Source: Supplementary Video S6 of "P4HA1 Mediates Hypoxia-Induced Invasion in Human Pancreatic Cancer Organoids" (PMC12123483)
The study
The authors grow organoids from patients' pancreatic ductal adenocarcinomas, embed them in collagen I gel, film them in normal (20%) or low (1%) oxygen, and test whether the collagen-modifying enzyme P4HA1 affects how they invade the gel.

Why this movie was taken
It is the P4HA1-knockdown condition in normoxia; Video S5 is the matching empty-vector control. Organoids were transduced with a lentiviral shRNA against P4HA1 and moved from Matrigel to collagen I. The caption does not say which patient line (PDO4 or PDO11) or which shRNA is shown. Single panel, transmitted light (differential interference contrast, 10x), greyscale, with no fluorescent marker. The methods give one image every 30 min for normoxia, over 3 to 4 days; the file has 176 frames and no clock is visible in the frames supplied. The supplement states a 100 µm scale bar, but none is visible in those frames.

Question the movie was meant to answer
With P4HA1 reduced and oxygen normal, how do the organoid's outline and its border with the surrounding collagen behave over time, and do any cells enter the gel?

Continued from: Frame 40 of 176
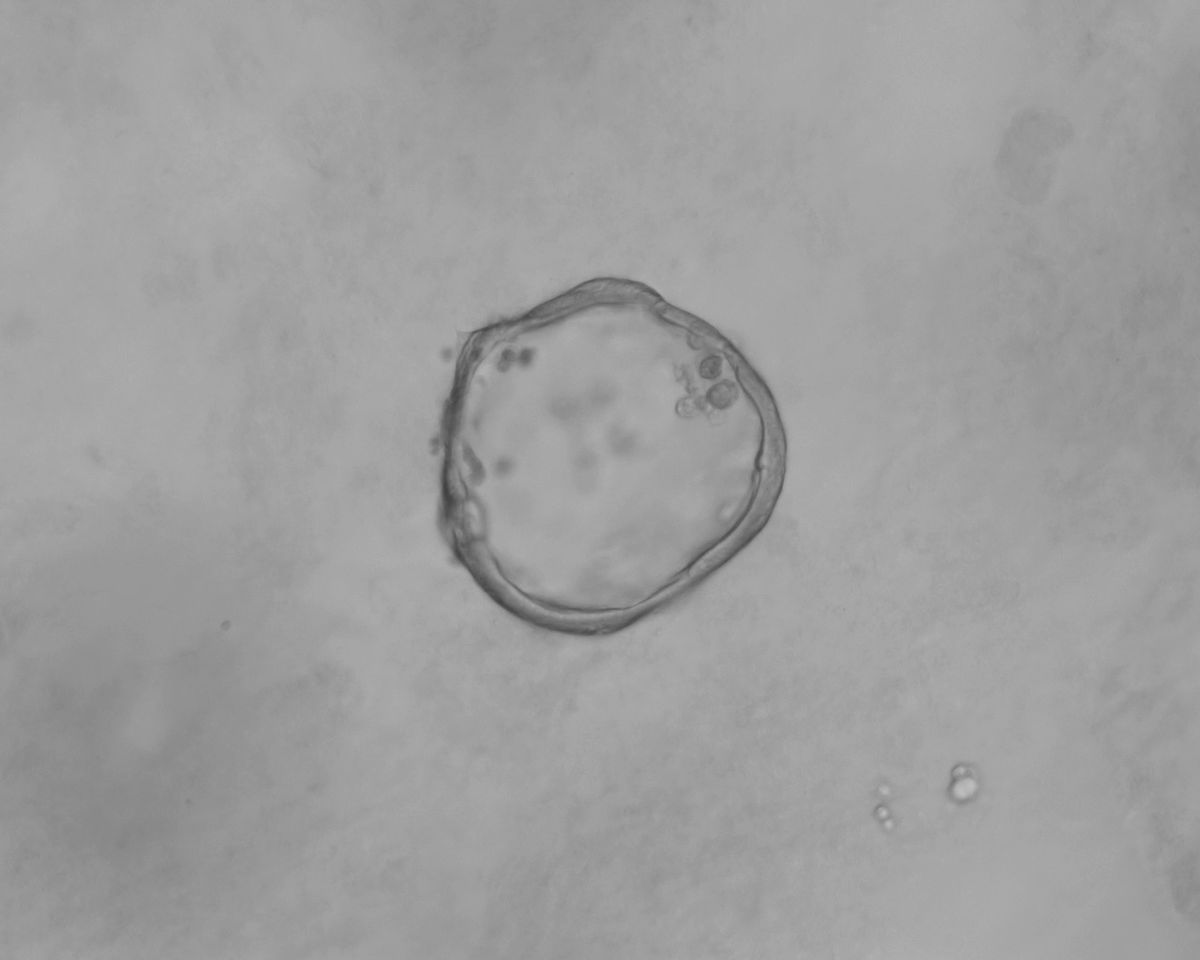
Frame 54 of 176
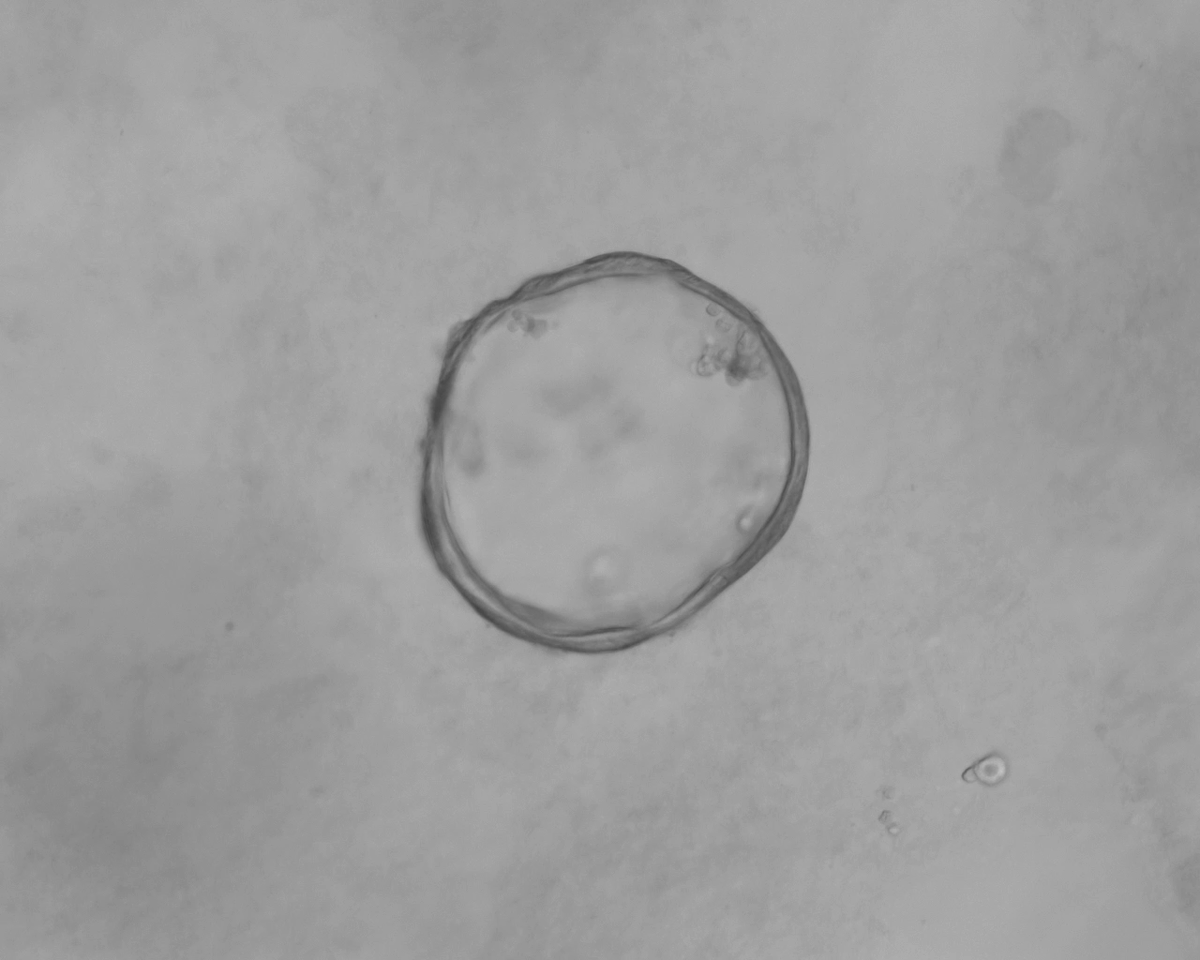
The epithelium reseals quickly and refills its lumen. The cyst narrows by about another 5% in the first 30 min, turns round at once, then grows steadily for some 6.5 h, widening by about 18% (roughly 65% in volume if near spherical). That is about half the speed of the first inflation, but without the long pause that followed the first collapse. The cyst is now about 3–4% wider than just before the second leak, so my suggestion of a fixed size limit weakens; tissue growth or cell rearrangement may let the wall hold more fluid at the same tension.

The wall thins and rounds up as it stretches. The lens-shaped pocket in the left wall fades from view, perhaps emptied, flattened or out of focus. Shed bodies break into smaller vesicles, consistent with dying cells.

No strands enter the collagen: the upper left tip becomes a blunt bump as the wall advances, favouring a tether. The isolated cell shifts gradually away from its neighbouring fragments and becomes pointed, reviving the case for motility.

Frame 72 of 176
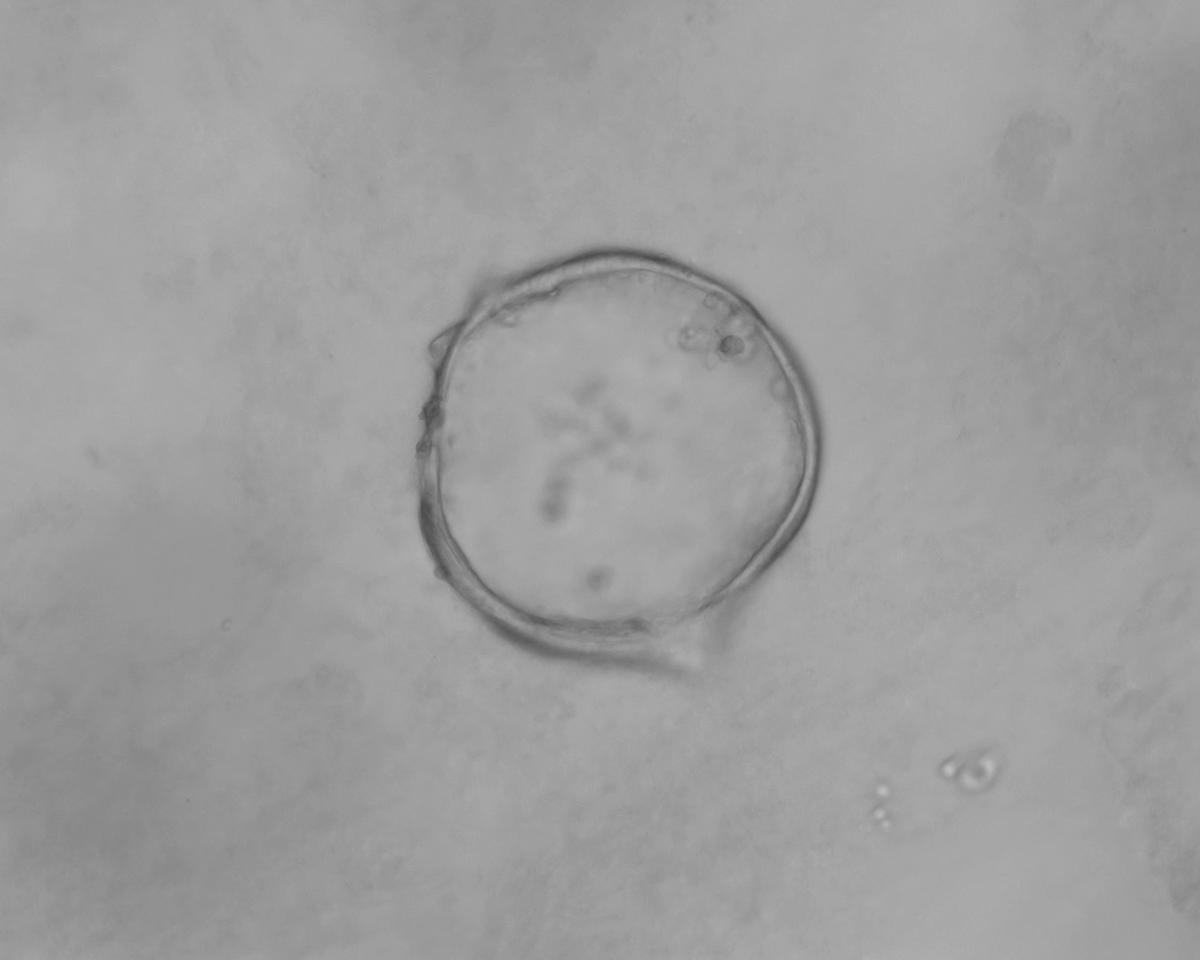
The epithelium springs another, smaller leak, and its basal border makes its first clear outward projection. Over about 2 h the cyst widens by some 3%, then narrows by 3–4% within a single 30-min step, about a tenth of its volume if near spherical, and slowly regains this over the next 5–6 h. The loss is as abrupt as in the earlier collapses but far smaller and does not grow, so the opening probably resealed within one interval. By the end the cyst is only about 1% wider than its peak before the loss and has stopped growing, so secretion and leakage are then nearly balanced.

At the lower right, a small tip appears before this loss, while the cyst is still swelling. It stays through the dip and broadens over hours into a wedge reaching into the collagen. Because it starts before the wall recoils and keeps growing, a passive tether explains it poorly. It may be a multicellular bud pulling on collagen, or a wall outpocketing; no cell detaches. The wedge is partly blurred, so its depth is uncertain.

The upper left bump becomes a clear, persistent triangle as the wall re-expands, weakening my tether interpretation there too. In the lumen, a dark, rounded body stands out in the shed clump, probably a condensed, dying cell.

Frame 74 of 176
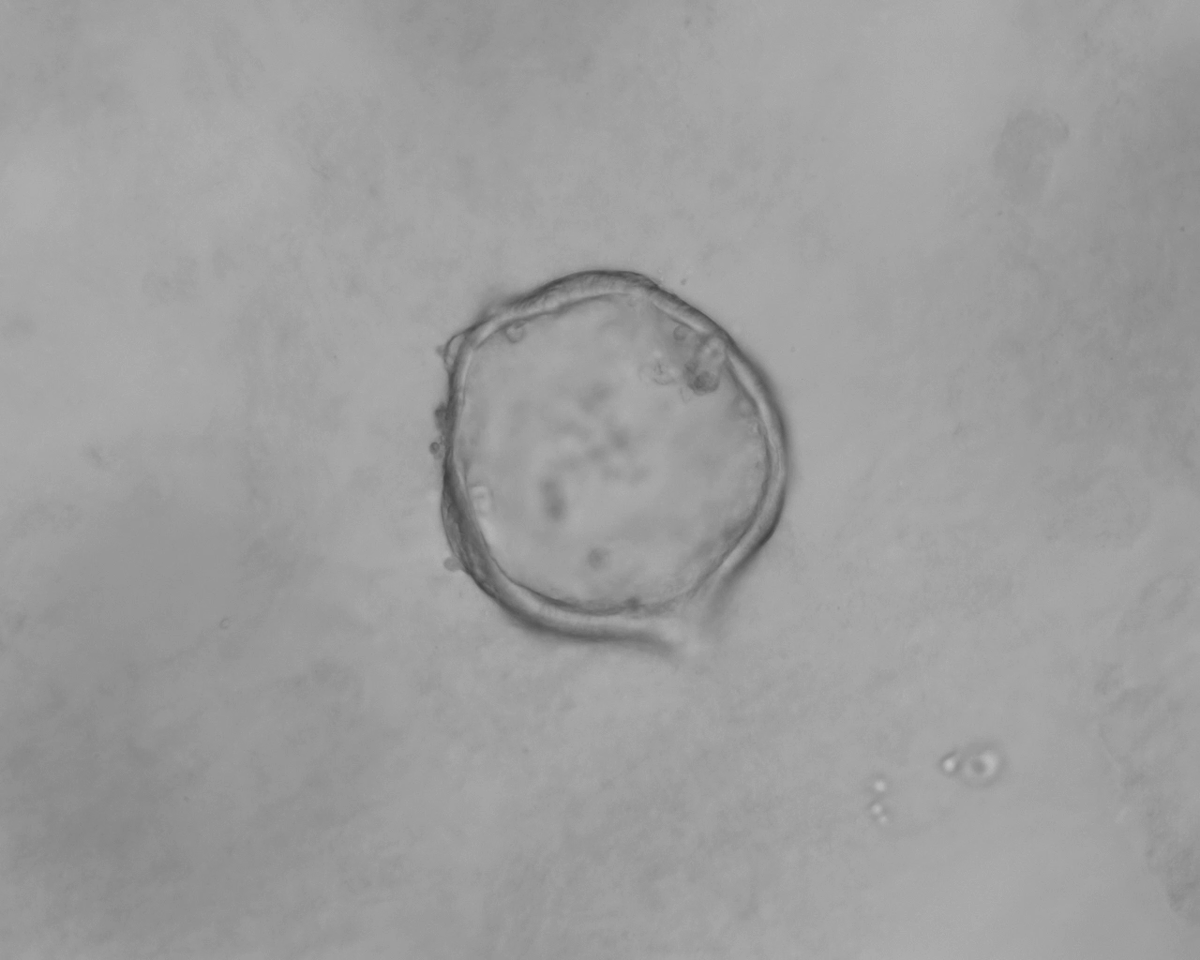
The epithelium leaks on a large scale for the third time, about 16.5 h after the second collapse and 7 h after the minor loss: the cyst narrows by some 5% in the first 30 min and about 6–7% in the next, a total loss of just under a third of its volume if near spherical. The near-balance I described was therefore short-lived. The loss again gathers pace, though less steeply than in the first collapse, as if a small junctional opening widened; no breach is visible and the shed bodies stay inside.

As tension falls, the wall recoils, thickens and becomes angular, particularly along the top and both flanks. The shed clump moves inward with the wall and compacts.

The lower right wedge retreats much less than the right flank, so it is probably held by adhesion to collagen; it does not lengthen into the gel, and no cells leave it. The upper left triangle and several outer bodies also lag, now standing out more from the surface, which again suggests partial anchorage. This recoil therefore shows attachment, not new invasion.

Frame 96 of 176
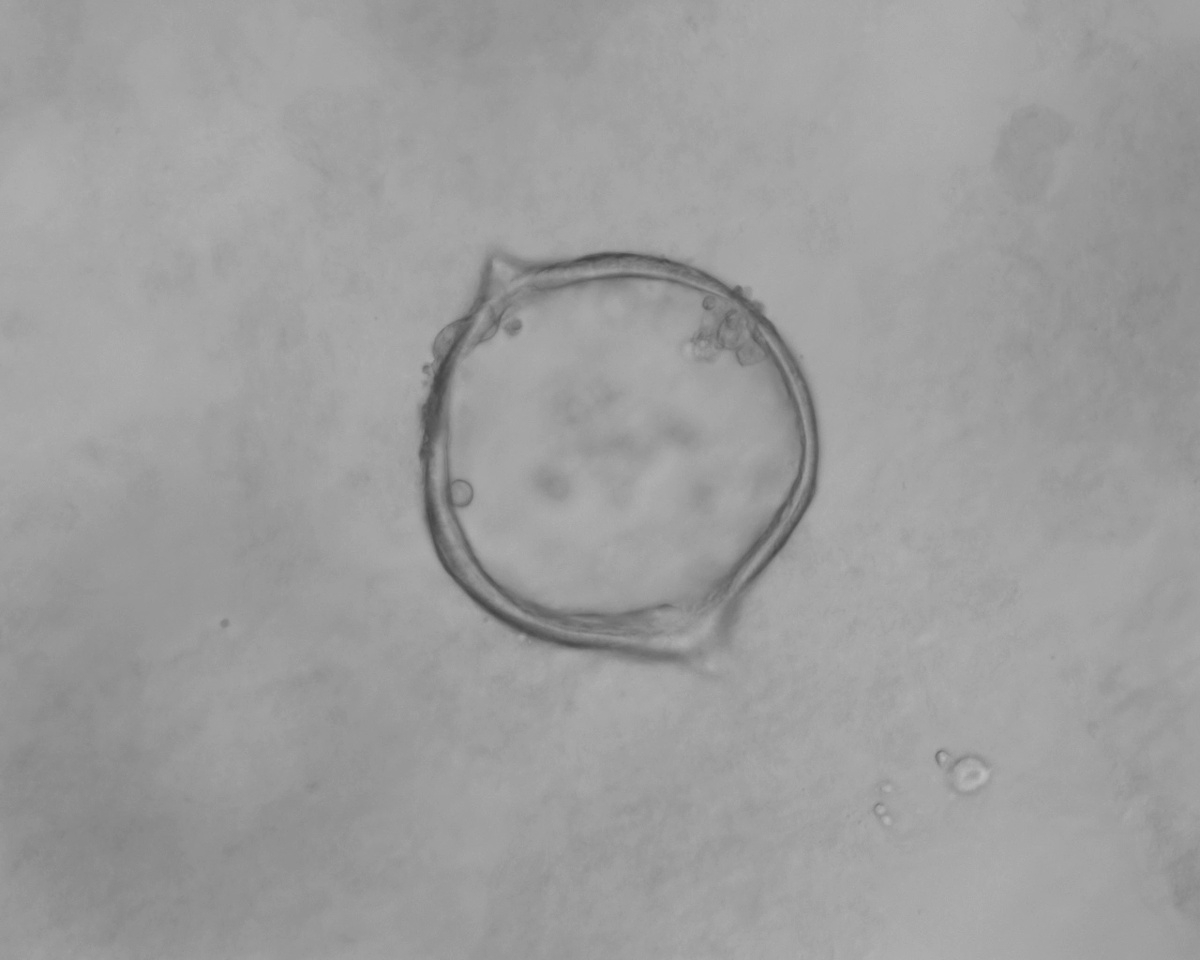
The epithelium goes on leaking briefly, then seals and refills again. The cyst narrows by a further 3–5% within the first hour and regains most of that over the next 2.5 h, then widens by roughly 10–13% over the last 7.5 h, or about 35–45% in volume if near spherical. The slow restart resembles the one after the first collapse, perhaps the time needed to close leaky junctions. The wall thins and rounds up as fluid accumulates.

Near the upper left, a second point emerges partway through this swelling and sharpens into a triangle beside the existing side bump, which flattens. Because it forms while the wall advances, recoil cannot explain it; active protrusion, local anchorage or a fold coming into focus remain possible.

The lower right wedge's tip barely moves as the wall catches up, supporting anchorage and weakening my growing-bud interpretation. No strands or detached cells enter the collagen. Small bodies appear outside the upper right wall, but their origin is unclear. Inside, the shed clump spreads out, and a round body on the left lining becomes sharply outlined, probably an extruded cell or vesicle.

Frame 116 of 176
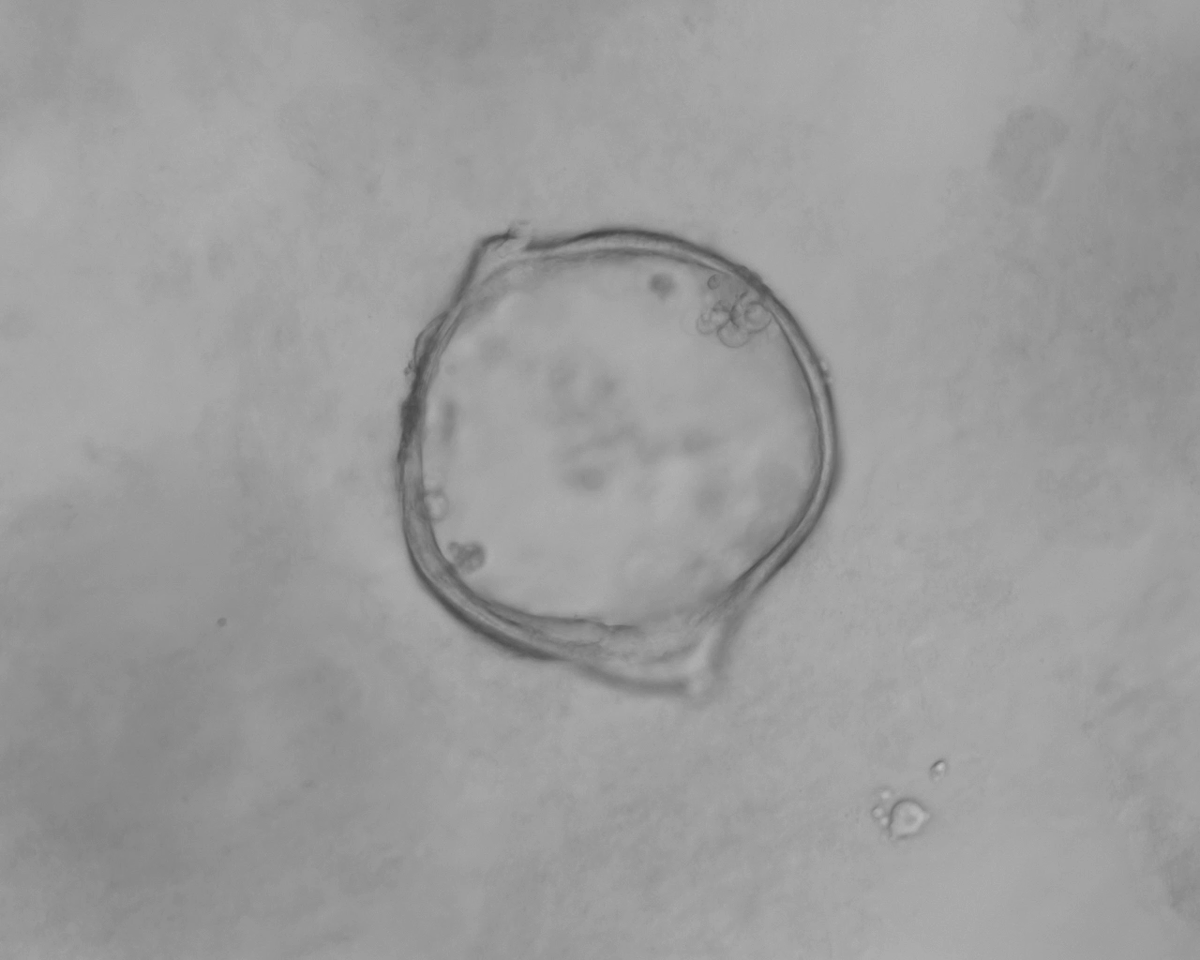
The epithelium keeps refilling without a visible collapse. Over these 10 h the cyst widens by about 12% (some 40% in volume if near spherical), and growth slows in the second half, so leakage or wall tension may be catching up with secretion. It has held for about 21 h since the third leak, the longest stretch yet, and by my running estimates is now larger than at any earlier peak. This further weakens a fixed size limit; added cells or rearrangement could allow it.

The lower right wedge moves outward with the wall and thickens at its base, so "tip barely moves" no longer holds. It may be a local bud, or wall folded or seen obliquely. The upper left point blunts and gains a small ragged edge. No strand or detached cell enters the collagen.

Dark bodies appear along the lining, probably shed cells or bodies drifting into focus. The isolated cell travels nearly two cell widths to the fragments, leaving its "bleb" behind: that was a separate body, and motility is now likely.

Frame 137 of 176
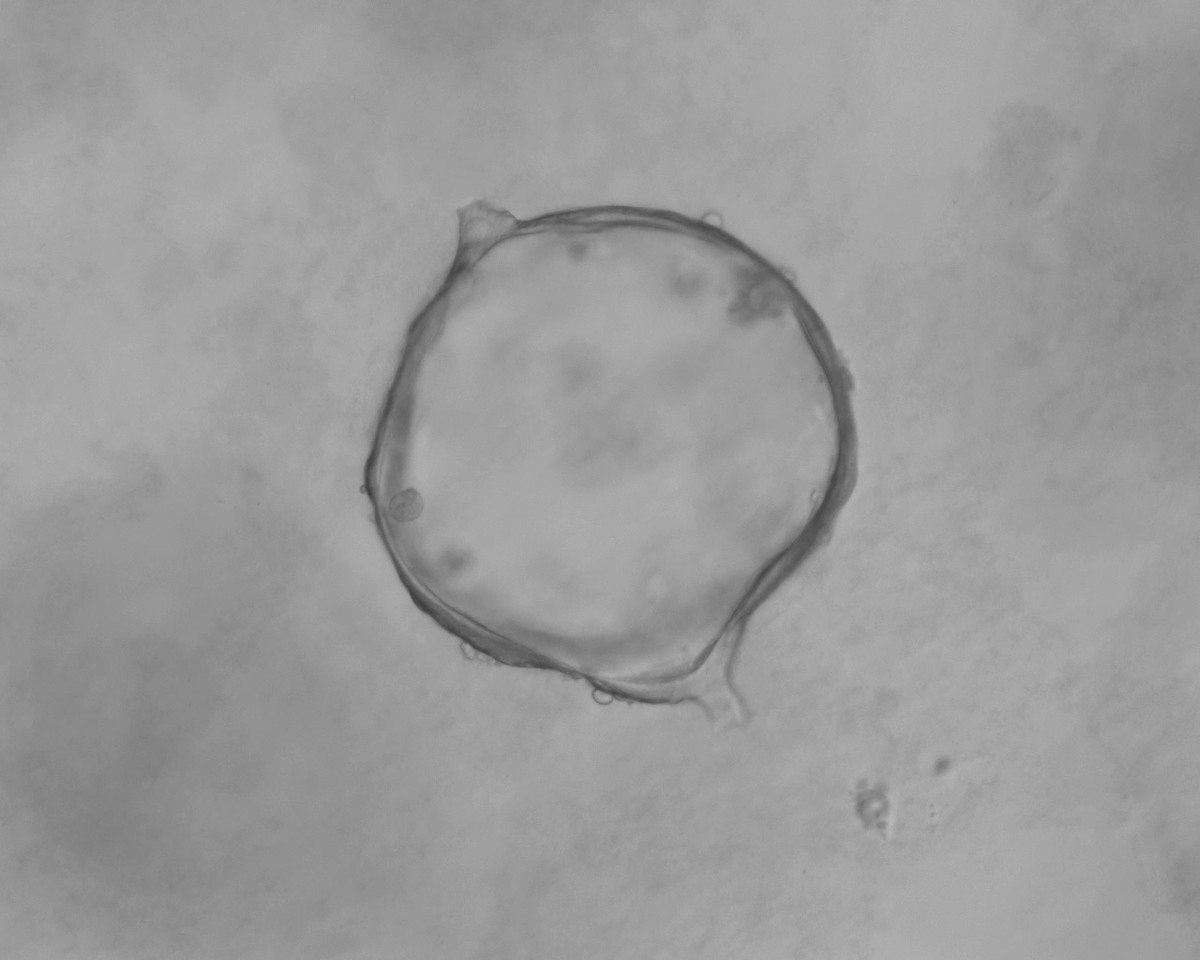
The epithelium keeps secretion ahead of leakage: the cyst widens steadily by about 8% over the first 8.5 h, or roughly a quarter more volume if near spherical. It looks larger still at the end, but a focus shift there makes that last gain uncertain. No collapse is visible for about 31 h since the third leak, and growth has not slowed to a plateau, so rearrangement or added cells probably lets the wall accommodate more fluid.

The lower right wedge now resolves as a thin, clear projection with a flared, forked end, while the lumen's lining appears to close across its base. That argues against a simple outpocketing; thin cell protrusions or a matrix-anchored sheet fit better. The upper left point has a similar pale, ragged cap. Both contact collagen, but no cell detaches and no long strand forms.

In the shed clump, one vesicle swells, consistent with dying cells. The isolated cell moves farther while its small neighbour stays put, supporting motility. Rounded bodies outside the wall may be blebs newly in focus.

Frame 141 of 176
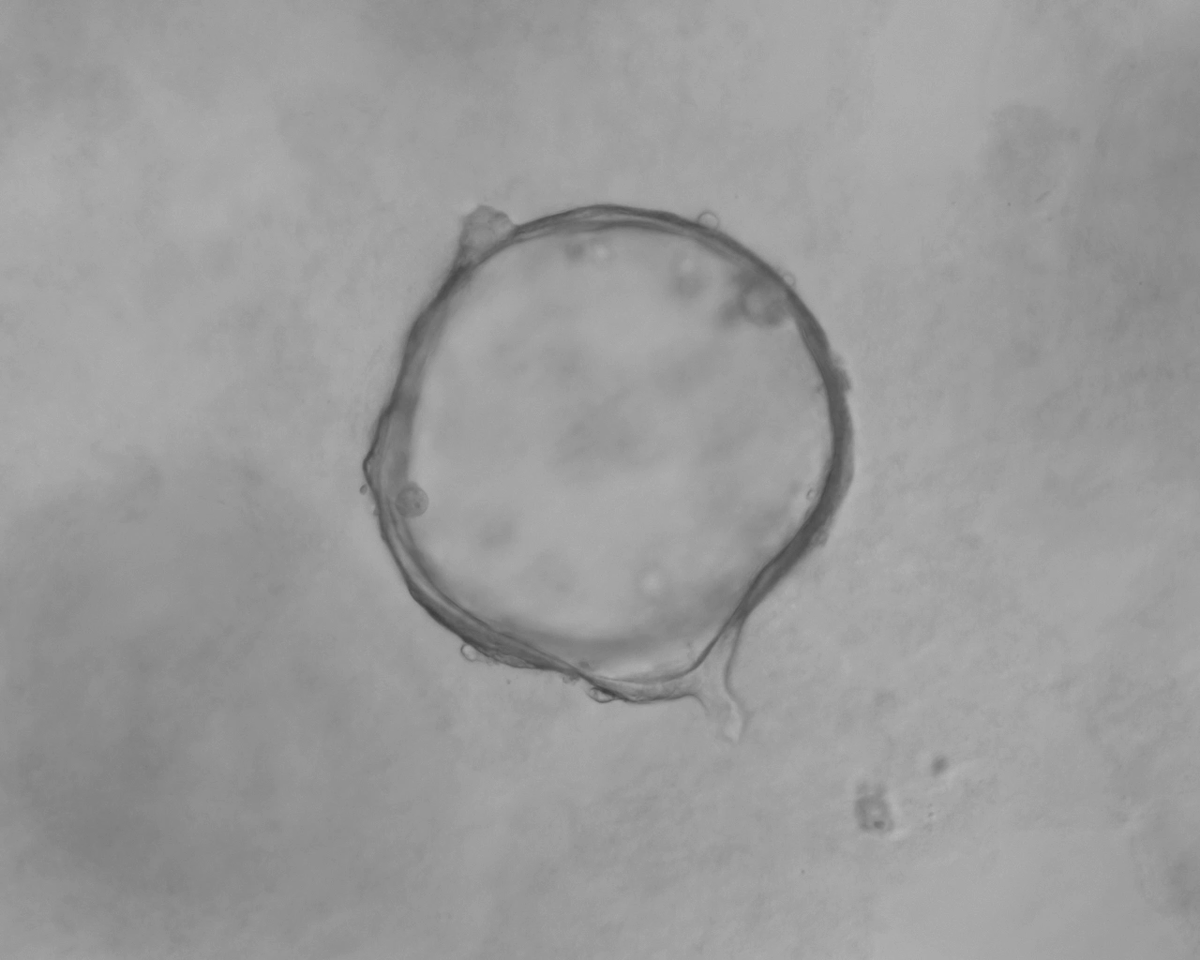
The epithelium stops gaining volume and may be starting a fourth leak, about 34 h after the third. The cyst widens by only about 1% over most of these 2 h, then narrows by roughly 2–3% in the last 30 min, or some 6–8% of its volume if near spherical. As it narrows, the wall thickens slightly and the left flank becomes more angular, as it did in the small loss before the first collapse. One step cannot show whether this will become a full collapse.

The lower right projection remodels: its fork closes into one rounded, slightly longer tip, mostly before the wall recoils, so recoil did not draw it out. That favours an active cell protrusion over a passive matrix-anchored sheet. The upper left cap rounds into a compact dome, perhaps a cell partly withdrawing its edge. Both stay joined to the organoid, and no cell enters the collagen alone.

The isolated cell compacts but barely moves.

